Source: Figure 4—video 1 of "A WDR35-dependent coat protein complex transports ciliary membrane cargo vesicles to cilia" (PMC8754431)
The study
The authors use mouse embryonic fibroblasts (MEFs) from normal embryos and from mutants to ask how membrane proteins get to the primary cilium, a small antenna-like structure on the cell. They focus on WDR35 (IFT121), a component of the IFT-A complex, part of the machinery that moves cargo in cilia.

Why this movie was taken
It is the live-imaging part of a test of membrane cargo localization. Cells were electroporated to express one EGFP-tagged protein (green), then serum-starved for 24 h to induce cilia. SiR-tubulin (magenta) stains microtubules. Layout: left column wild type (WT), right column Wdr35 null; top row ARL13B-EGFP (a membrane-associated GTPase), bottom row Smoothened-EGFP (a membrane-integrated signalling receptor). Live confocal imaging, 63× oil objective. Each panel has its own clock, starting at 0 and ending at about 11 min (top right 10 min 50 s, others 11 min 11 s). Scale bars 5 µm, drawn at different lengths, so magnification differs between panels. Playback 5 frames per second.

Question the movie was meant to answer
Where are ARL13B and Smoothened found in living cells with and without WDR35?

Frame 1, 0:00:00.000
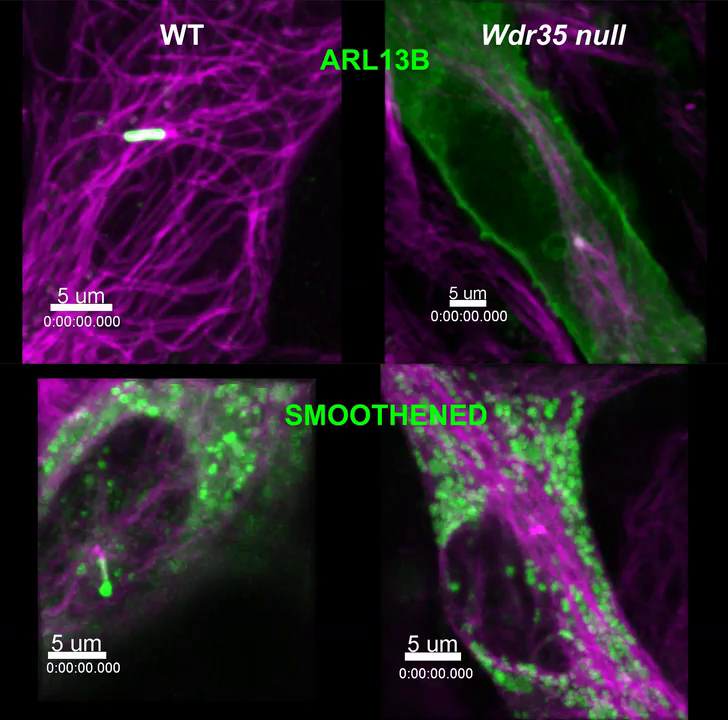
Each serum-starved fibroblast is expected to build one primary cilium, a microtubule axoneme growing from the mother centriole and sheathed in membrane continuous with, but compositionally distinct from, the plasma membrane. That distinction depends on selective delivery and retention: lipid-anchored ARL13B and the seven-pass receptor Smoothened must reach the base, cross a diffusion barrier and be kept inside. IFT-A is classically linked to retrograde transport, and in other work it also brings TULP3 and its membrane cargoes, ARL13B among them, into cilia (PMC9272769). Removing WDR35 tests where these cargoes go without an intact IFT-A.

At time zero, sorting already differs. The wild-type cell concentrates nearly all its ARL13B in a cilium about 3.4 µm long, whereas the null cell spreads most of it along the plasma membrane and through the cytoplasm. Yet the null cell also gathers ARL13B in a spot roughly 1.5 µm across where its microtubules converge, more than twice as bright as the cytoplasm around it. Equally dense microtubule bundles nearby lack this signal, so it is not tubulin stain leaking through. The spot could be a stunted cilium or vesicles clustered at the centrosome. Wild-type Smoothened lines the cilium and fills a swollen end opposite the tubulin-bright base, with a further pool in perinuclear puncta. The null cell is packed with Smoothened-positive bodies, yet its tubulin focus shows no clear enrichment. Many bodies approach 1 µm, large for single transport vesicles, so they may be endosomes, lysosomes or clusters; expression level could also contribute.

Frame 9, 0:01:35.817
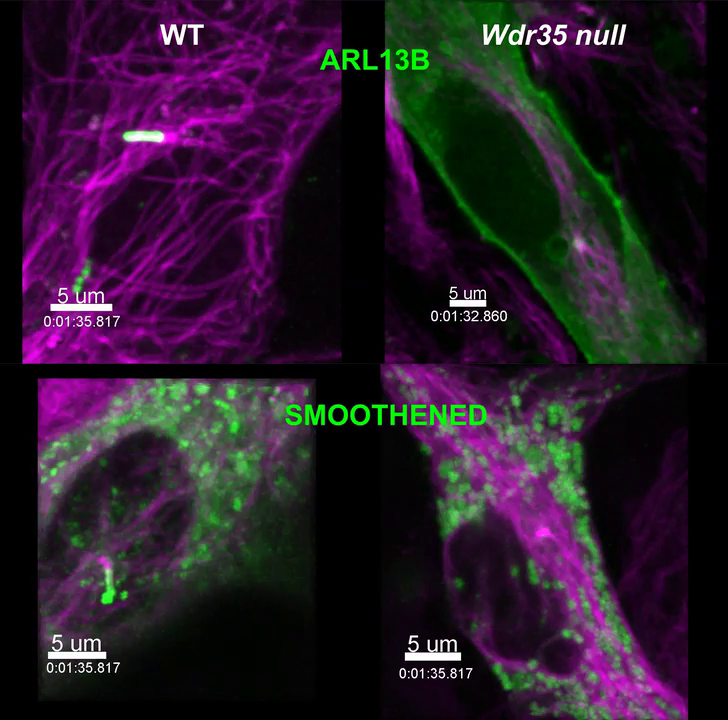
The wild-type cells hold their cargo in the cilium while the membrane traffic around it keeps moving. ARL13B stays concentrated along a cilium of unchanged length. By about 1 min, ARL13B-positive puncta have appeared beside the nucleus, and they form a short beaded row by 1 min 36 s. The row could be several carriers on one track, or a single moving body recorded repeatedly as the focal planes were scanned.

Wild-type Smoothened remains along its cilium, but the swollen tip becomes less round and small puncta now lie beside it. Shedding from the tip is possible, yet these may equally be cytoplasmic vesicles passing underneath; no detachment is resolved. Its perinuclear bodies rearrange between time points.

The null cells do not correct their sorting. ARL13B still follows the plasma membrane, fills the cytoplasm and outlines a ring, probably a vacuole, beside the nucleus. Smoothened bodies shift position, so they are not frozen in place, but the tubulin focus gains no visible Smoothened. That argues against a general arrest of vesicle movement.

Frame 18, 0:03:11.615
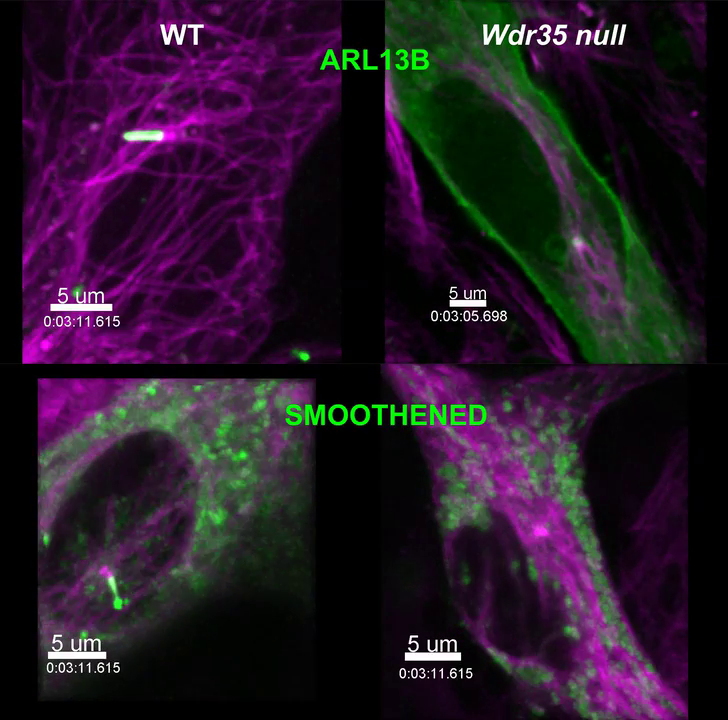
The wild-type Smoothened cilium holds its receptor while changing its posture. The shaft swings roughly 15° about its tubulin-bright base over about 95 s, with little change in length. Passive bending by cytoplasmic movement or a shift of the basal body could do this, since primary cilia generally do not beat. An elongated Smoothened-positive body lies near the tip at 2:08 and closer at 2:40, then has left the tip by 3:11. One small punctum still touches the tip. The elongated body's passage favours a moving carrier over shedding, though the slimmer tip leaves some loss possible.

ARL13B stays in its cilium as the beaded row dwindles to one punctum, fitting mobile carriers. A bright, tailed ARL13B body enters at the cell's margin from 2:08; it could be a large carrier or part of a neighbouring cell.

In null cells, ARL13B remains on the plasma membrane, in the cytoplasm and in its spot at the microtubule focus. Smoothened bodies still jostle, some now looking hollow, consistent with receptor on endosomal or lysosomal membranes, but the Smoothened cell's tubulin focus gains none. Smoothened in this cell has dimmed by about 30% since the start, against roughly 6% in the wild-type cell, so bleaching or bodies leaving the imaged depth, or both, may be thinning the visible pool.

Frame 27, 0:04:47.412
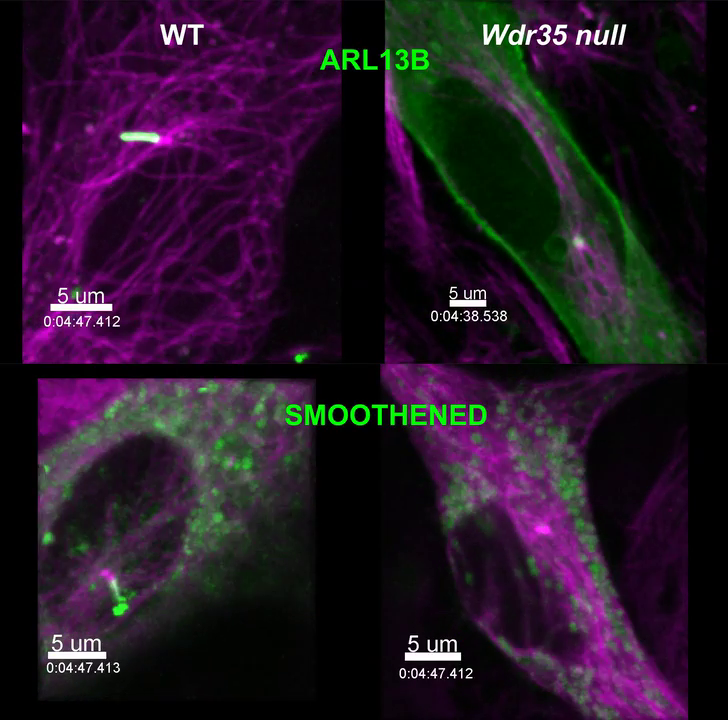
The wild-type Smoothened cilium keeps its receptor but reshapes its distal end. The tip becomes bulkier and lobed by 4:47, while the shaft looks thinner and weaker in Smoothened. Receptor may have moved from shaft to tip by diffusion or IFT, but a carrier lying beneath the tip or a tilt through the focal planes would look similar. This regained bulk weakens the earlier suggestion of net loss from a slimming tip. Nearby perinuclear Smoothened bodies keep regrouping, so cytoplasmic traffic continues.

ARL13B remains along its cilium, which tilts and bows slightly without a clear length change. The ARL13B body at the cell's margin stays put, losing its tail and later regaining a side lobe. That fits a carrier in transit less well than a tethered structure, perhaps a neighbour's cilium seen obliquely.

Null cells still mis-sort both cargoes, but not identically. ARL13B stays mainly on the plasma membrane and in the cytoplasm, while its spot at the microtubule focus now stands about three times above the local cytoplasm. A short cilium or a vesicle cluster there is keeping this cargo. The shifting Smoothened bodies deliver no visible receptor to the tubulin focus of their cell.

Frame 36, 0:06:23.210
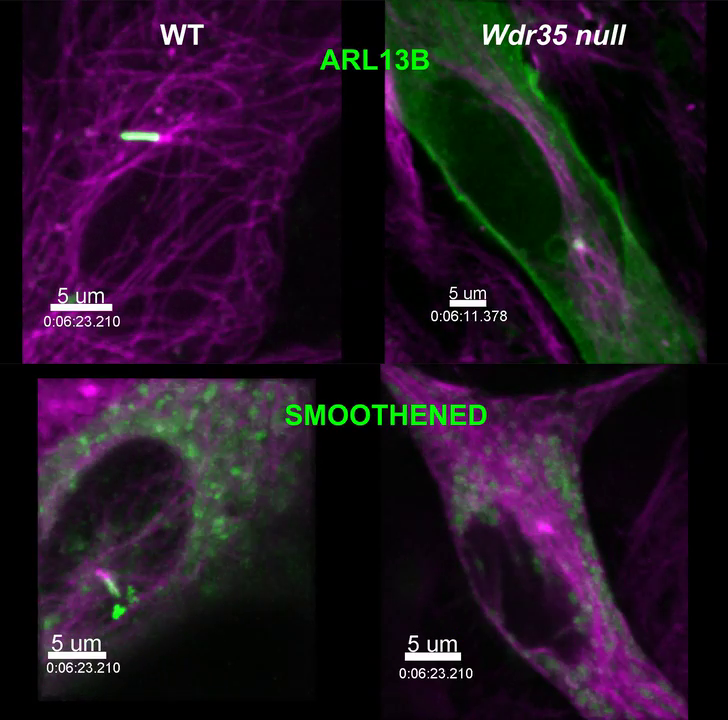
The wild-type ciliary tip is the most active site: at 5:19 a Smoothened-positive loop flanks it, and by 6:23 a bright body sits just beyond the shaft, across a narrow gap, with small puncta alongside. This revives tip shedding as a possibility, but a membrane neck outside the focal planes or vesicles passing beneath would look similar. The shaft has swung again and still holds receptor.

The wild-type ARL13B cilium is steady. At the cell's margin, the ARL13B body trails a beaded row at 5:19, is almost out of view by 5:51, then is gone. This corrects my tethered-cilium suggestion: it is mobile, and the beads are probably one body caught in successive focal planes.

The null Smoothened cell is drawing itself in. Its margin beside the nucleus has moved inward 2–3.5 µm since the start while the opposite margin held, and Smoothened bodies thin out from the broad cytoplasmic extension, leaving microtubules there and most bodies nearer the nucleus. Cell contraction or reshaping with inward transport is likely; the neighbouring cell stays steadily in view, which makes focal drift alone less likely. The tubulin focus still gains no receptor. Null ARL13B still marks the plasma membrane, now outlining small bulges that suggest local ruffling, and its spot at the microtubule focus persists.

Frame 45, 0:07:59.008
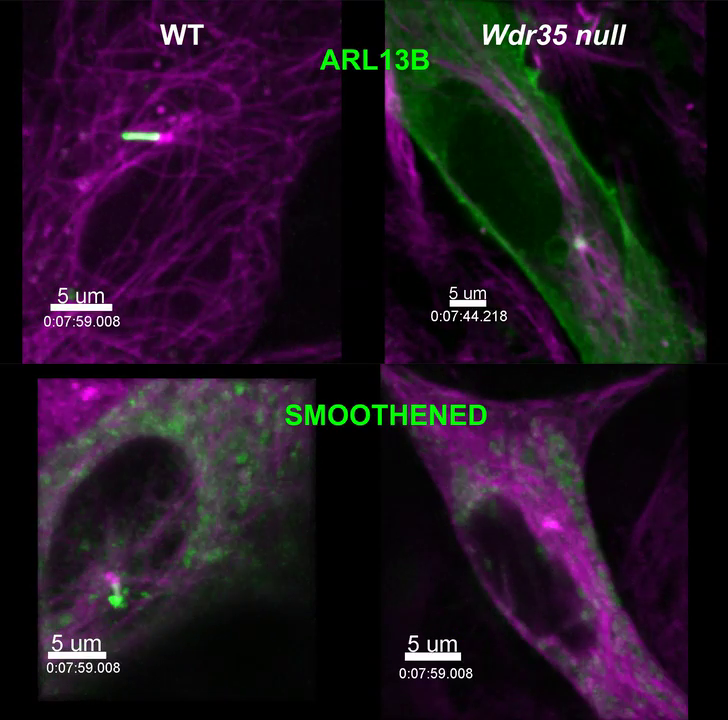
The wild-type Smoothened cilium draws its distal bulk back onto the shaft. At 6:55 a dim Smoothened-positive bridge already joins the bright body to the shaft across the former gap; the body meets the shaft directly from 7:27 and forms a lobed cap by 7:59. This weakens the case for shedding: the body was probably joined all along by a thin or out-of-focus neck, although a passing carrier could also have come to lie against the tip. The base-to-cap distance falls by about a third, from 3.3 to 2.1 µm. The cap folding back over the distal shaft, or the shaft tilting as it swings again, explains this better than disassembly. Small Smoothened puncta persist beside the tip, and their origin remains unresolved.

The wild-type ARL13B cilium keeps its length and cargo, with tubulin bright at its base. In the null cell, ARL13B remains on the plasma membrane, where small protrusions change shape, consistent with ruffling. Its spot at the microtubule focus holds steady at about three times the local cytoplasm and is brighter than most of the plasma membrane, so a fixed pool is being retained there.

The null Smoothened cell keeps narrowing over its nucleus, the retreating margin now 3–5 µm inside its starting position. Its bodies regroup around the nucleus, still without enriching the tubulin focus.

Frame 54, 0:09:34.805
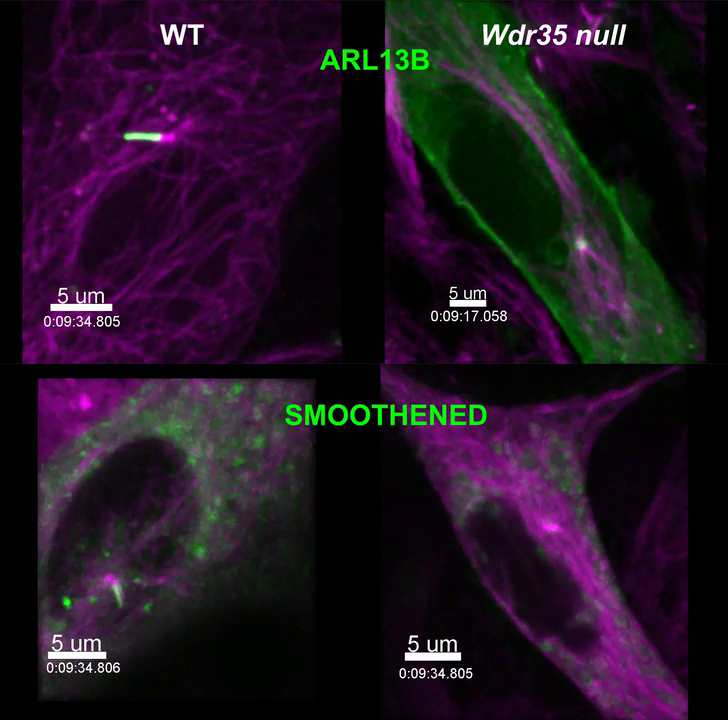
The wild-type Smoothened cilium appears to lose its distal bulk while keeping its receptor-bearing shaft. At 8:30 the shaft is fully visible again, with a bright lobed cap spreading to one side, so the earlier shortening was not disassembly. By 9:02 the cap is gone, leaving a tapered shaft about 2 µm long, and a compact Smoothened-positive body lies about 2.5 µm to its side; by 9:34 that body is roughly 4 µm away. This is the strongest evidence yet for shedding, which the bridged tip had made less likely. In other ciliated cells, including fibroblasts, ectosomes carry membrane and receptors off the tip (PMC11724091). But the body holds only about a third of the cap's signal, so the rest dispersed, left the imaged depth or was never part of the tip. The break itself falls between time points, so a cytoplasmic carrier leaving from beneath the tip remains possible.

The wild-type ARL13B cilium bows slightly but keeps its length and cargo. An ARL13B body reappears at the margin where one left earlier, perhaps the same mobile structure returning. Null ARL13B still follows the plasma membrane, from which a faint, rounded bulge spreads by 8:46, consistent with ruffling or blebbing, and its spot at the microtubule focus is unchanged. The null Smoothened cell stops narrowing; its bodies rearrange without enriching the tubulin focus.

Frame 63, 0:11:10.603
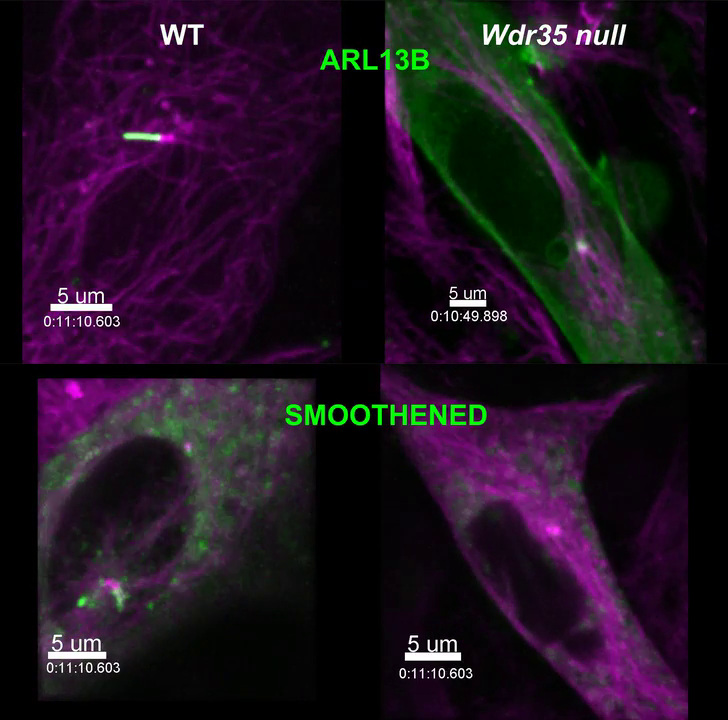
The wild-type ciliary cargo stays put to the end, but the Smoothened-positive body beside its cilium has stopped receding. It lingers at 10:06 and 10:38, then by 11:10 lies about 1 µm nearer the shaft. My last note leaned too far toward shedding: this reversal fits a cytoplasmic carrier as well as a released ectosome drifting nearby. The shaft still holds receptor but now looks irregular and lobed, either from regrouped membrane or overlapping vesicles. The ARL13B cilium keeps its length and cargo.

The null cell's plasma membrane remodels in cycles: the rounded ARL13B-marked bulge has nearly withdrawn at 9:48, returns faintly at 10:18 and is larger and brighter than before at 10:49, when a pointed protrusion stands beside it. Advance and withdrawal within a minute suit blebbing or a ruffling lamella. The null Smoothened cell's thin microtubule-containing process shortens by about 2 µm in the last interval, perhaps by retraction or focal drift, while its receptor bodies remain cytoplasmic.

Across 11 minutes, the two cargoes behave differently without WDR35. Smoothened never visibly enriches at its tubulin focus. ARL13B is mostly dispersed, yet a small pool stays concentrated at its focus from start to end. In these cells, proper ciliary filling fails although membranes remain mobile, consistent with defective entry or retention, but ARL13B is not excluded from the ciliary base region.

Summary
A fibroblast's primary cilium keeps a membrane composition of its own by admitting selected proteins at its base and retaining them. In wild type, ARL13B fills a roughly 3.4 µm cilium from 0:00 to 11:10 with no clear length change, beyond a tubulin-bright base. Wild-type Smoothened also stays in its cilium, which pivots about its base, while the tip remodels: a swollen end at 0:00, a bright body across a gap at 6:23, a dim bridge at 6:55, a lobed cap at 7:59, then a tapered shaft by 9:02 with a separate body to its side. That body carries only about a third of the cap's signal and by 11:10 lies nearer an irregular shaft, so shedding is unproven.

Without WDR35, most ARL13B spreads through the plasma membrane and cytoplasm, but a compact pool about 1.5 µm across persists where microtubules converge, at two to three times the local cytoplasmic signal. Smoothened occupies many cytoplasmic bodies and does not clearly enrich at its tubulin focus. These bodies rearrange, the Smoothened cell draws one margin in by 3–5 µm before 8:00, and an ARL13B-marked bulge advances, withdraws and returns by 10:49, so membranes remain mobile. Null Smoothened signal falls by about 60% by 11:10, probably through bleaching, focal change or both.

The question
In wild-type cells, ARL13B is almost entirely ciliary, while Smoothened is in the cilium and in perinuclear bodies. In null cells, ARL13B is mainly on the plasma membrane and in the cytoplasm, with a small concentrated spot at the microtubule focus; Smoothened is in cytoplasmic bodies, without clear enrichment at its focus. The 0:00 frame shows this best, and 3:11, 6:23 and 11:10 show that it persists.

The movie answers the localization question clearly for these four cells, but only partly for the genotype. It shows one cell per condition, expression levels may differ, and no independent marker shows whether the null foci are cilia or centrosomes. It does not separate failed delivery, entry or retention.

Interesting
1. The wild-type Smoothened cilium repeatedly changes its distal membrane and loses its bulk by 9:02. This could be ectosome release, a tethered tip or passing carriers. Confidence is high for the remodelling and low for shedding. Faster volumetric imaging with membrane and axoneme markers, plus actin inhibition, would test it.

2. The null ARL13B cell keeps ARL13B concentrated at its microtubule focus throughout, whereas the null Smoothened focus stays close to background. Some lipid-anchored ARL13B may enter a stunted cilium, or gather on vesicles docked near it, while the multipass receptor does not. Confidence is high that the pool is there and low for what holds it, since the two cells differ in expression and display. Co-expressing both cargoes with centriole and transition-zone markers, followed by super-resolution or correlative electron microscopy, would test it.

3. The null ARL13B cell ruffles or blebs: a rounded bulge spreads by 9:17, nearly withdraws at 9:48 and is largest at 10:49 beside a pointed protrusion. Excess surface ARL13B might alter cortical actin, or this may be ordinary motility or stress. Confidence is good for the remodelling and low for the cause. Actin imaging in untransfected, expression-matched and WDR35-rescued cells would help.

